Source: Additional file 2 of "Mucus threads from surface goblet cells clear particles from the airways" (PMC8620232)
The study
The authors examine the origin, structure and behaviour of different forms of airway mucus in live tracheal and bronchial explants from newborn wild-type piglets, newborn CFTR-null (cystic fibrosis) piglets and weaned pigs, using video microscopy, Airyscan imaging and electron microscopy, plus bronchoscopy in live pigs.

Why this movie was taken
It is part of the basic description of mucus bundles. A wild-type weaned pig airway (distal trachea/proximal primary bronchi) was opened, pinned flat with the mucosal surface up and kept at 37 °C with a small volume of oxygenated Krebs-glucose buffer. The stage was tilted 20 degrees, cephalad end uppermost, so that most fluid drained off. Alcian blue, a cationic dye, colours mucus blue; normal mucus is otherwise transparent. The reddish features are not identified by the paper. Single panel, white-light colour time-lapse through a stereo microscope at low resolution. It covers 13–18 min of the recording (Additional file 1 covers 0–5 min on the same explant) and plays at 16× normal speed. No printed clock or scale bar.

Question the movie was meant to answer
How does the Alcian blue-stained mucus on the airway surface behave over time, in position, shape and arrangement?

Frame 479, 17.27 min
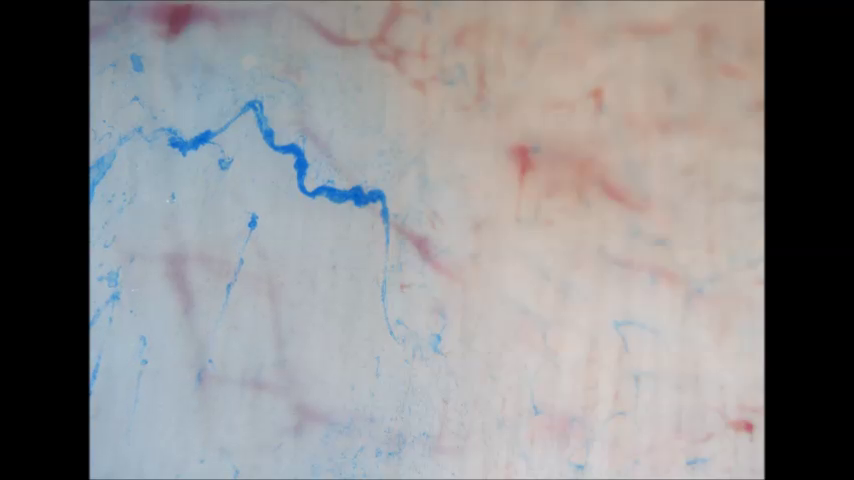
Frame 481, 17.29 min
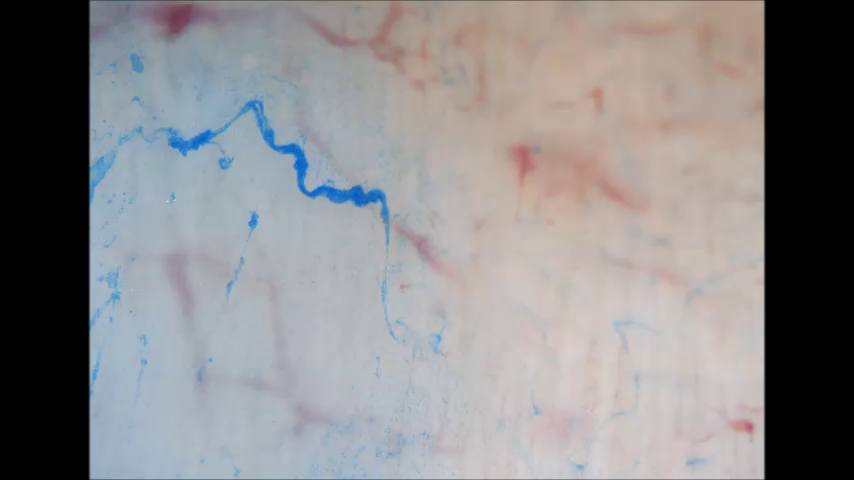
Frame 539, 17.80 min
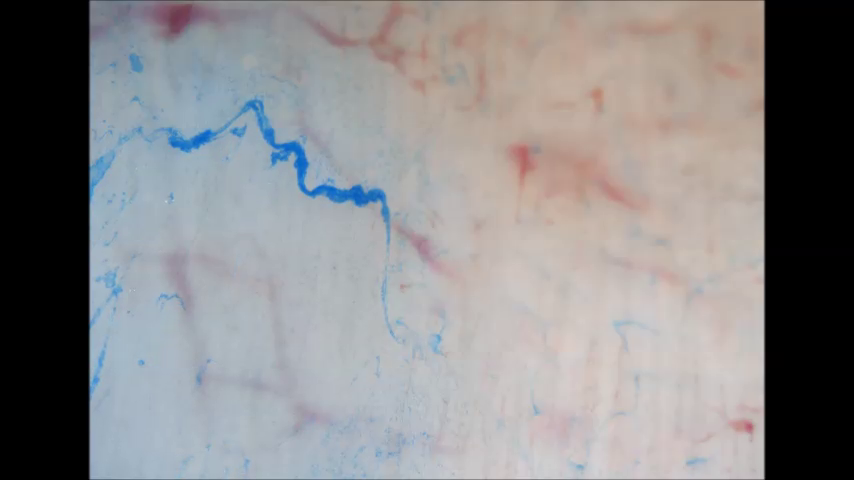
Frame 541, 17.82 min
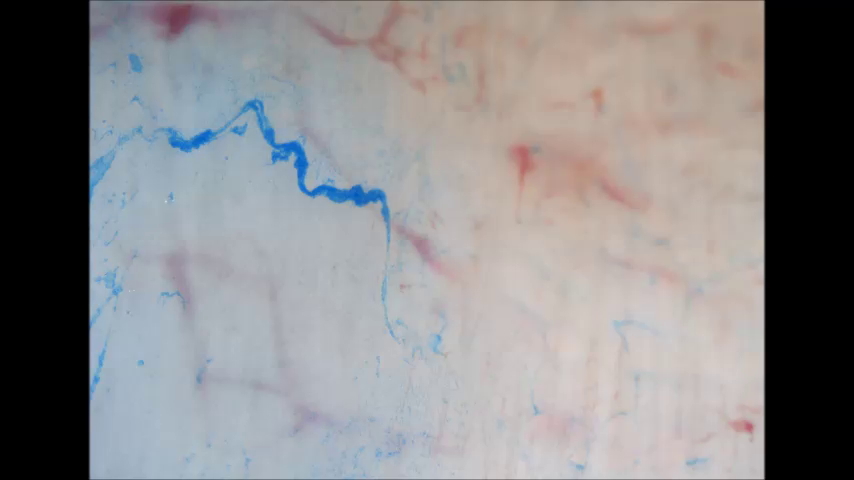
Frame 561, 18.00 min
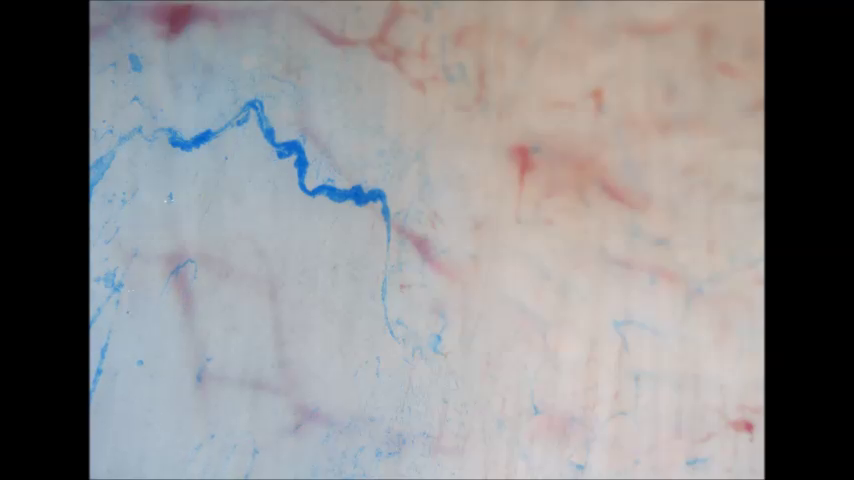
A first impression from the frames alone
A near-invisible thread breaks with recoil at both ends, and the freed piece then travels several times faster without a visible pull. Seen: the small fleck, which had been advancing, shifts back and stops. The filament folds forward into the clump, and the compacted mass afterwards covers in about one sampled interval (17.43-17.57 min) several times the distance it covered in earlier equal intervals. Established: mucus gels are viscoelastic and recoil when cut. Inference: the backward movement of the fleck is the best evidence in this movie for stored tension, and the delay between recoil and fastest transport separates elastic release from a later sustained drive. A thread too faint to see continuously can therefore set the speed of a much larger mass. This offers a way to estimate tether load relative to ciliary drive.

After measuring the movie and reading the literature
Airway mucus thread lets go; blob springs back
In one event on a healthy pig airway a stretched, barely visible mucus link let go: the small blob behind it jumped back about 15 micrometres, the strand in front ran forward and folded, and the clump it joined sped up about sevenfold some ten seconds later, for a reason not yet established.

What could not be tested comes first. These movies contain no ciliary arrest, no mucus-softening control and only one image per second, so the forces are inferred from movement in a single event.

Cilia sweep mucus up the airway while threads hold pieces of it back. Here a clump, its filament and a small rear fleck crept upward in line. The fleck then jumped back 3.2 px in one image and 0.4 px in the next, about 15 um in all, against a tracking scatter below 0.4 px, and afterwards crept forward about five times more slowly. The jump is not on the codec refresh at frame 481, the tissue does not drift, and the new position survives the next refresh. In 13,258 compact patches only this fleck pair gave strong backward matches; refresh steps do create false ones, 5 of 397. The companion movie gave none in 13,181.

At the same moment the filament ran forward at about 11 px/s and folded into the clump. It did not slow during this run, so cilia sweeping a slack strand explain it better than a spring. Opposite motion of the two linked pieces makes release of stored tension the best account of the fleck, at about 80%. Snapping and peeling off cannot be told apart. Of five releases examined, two left a visible piece behind, and one of those two rebounded clearly.

The clump gained little at the break; its sevenfold acceleration came 8-11 s later. A thin tail appeared to hold still until then and vanish, suggesting a second link. A direct test was mixed: the tail's pixels were being updated, but its constant faint signal disappeared in one step, as codec residue would. Two other releases showed no second stage. Compaction or faster local cilia are equally possible. That the faint link set the clump's speed is not shown.

Backward jumps are not unique to this movie. On a newborn wild-type explant, a charcoal particle jumped back twice while its neighbours stayed still, without a visible break.

The source paper shows only stills from 13 and 18 min and reports intermittent attachment and detachment, not rebound. Stretching, breaking and recoiling strands are known in pig airways, chiefly in cystic fibrosis, and breakable tethers have been modelled. What remains is one wild-type example with the rebound measured at the release. Faster, uncompressed imaging of labelled threads would show whether a second link exists and how quickly tension relaxes.

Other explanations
(1) Codec refresh or repeated frames: about 2%; such artefacts exist (5 of 397 refresh patches) but not at this step. (2) Downhill slip or local backflow on the 20 degree tilt: about 12%; no other tracked patch stepped back then, and motion stopped within 2 s, but file 1 has slow downward drift. (3) Peeling of an adhesive contact instead of thread breakage: about 40% within the tension explanation; not separable. For the clump's LATE acceleration: (4) a second hold letting go, about 35%. For: a tail tip stayed put at frames 490-496 and vanished at 498, as acceleration began, and 50-76% of pixels in that band were re-coded in those frames, so it was not simply frozen. Against: its excess was a constant 12 grey levels and disappeared across several bands in one step, as codec residue would; no rebound was seen there. (5) Lower drag or surface contact after compaction, about 35%. (6) Locally faster cilia, about 25%; against it, the filament had already moved faster further back.

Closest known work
Nearest: PMC9060506 (opened): pig mucus strands are pulled by cilia, stretch, break and are swept on; in CF pigs anchored strands retract abruptly, also ex vivo, while in non-CF pigs it reports recoil as uncommon. Left as new: one wild-type event where the rebound of the piece left behind is seen at the release itself, with its size. PMC5596833 (opened): variable speed and multi-site MUC5AC anchoring; no rebound in the passages read. PMC10661087 (opened): simulated spring strands with breakable goblet-cell bonds, buckling and velocity fluctuations; forces stated unknown. PMC13345036 (opened): tethering delays particles until strands break. PMC4346163: not available.

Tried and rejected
Recoil decay fit: impossible, the jump is over in 1-2 images at about 1 s each, so no time constant, force or tether load can be given. Second hold: tested by pixel re-coding, outcome mixed, so its probability was lowered. Two-stage release as a rule: the first event (frames 40-92) speeds up once at about frame 58-64 and shows no late second jump, and the mass at frames 356-376 slows after its run, so two stages are not general. Other breaks: no second clear rebound (1 of 2 with a piece left behind). A left thread folding at 481-505 has no rear piece to test. The patch scan misses faint, large or deforming objects. My earlier statement that other movies show no backward jumps is withdrawn because of file 7.

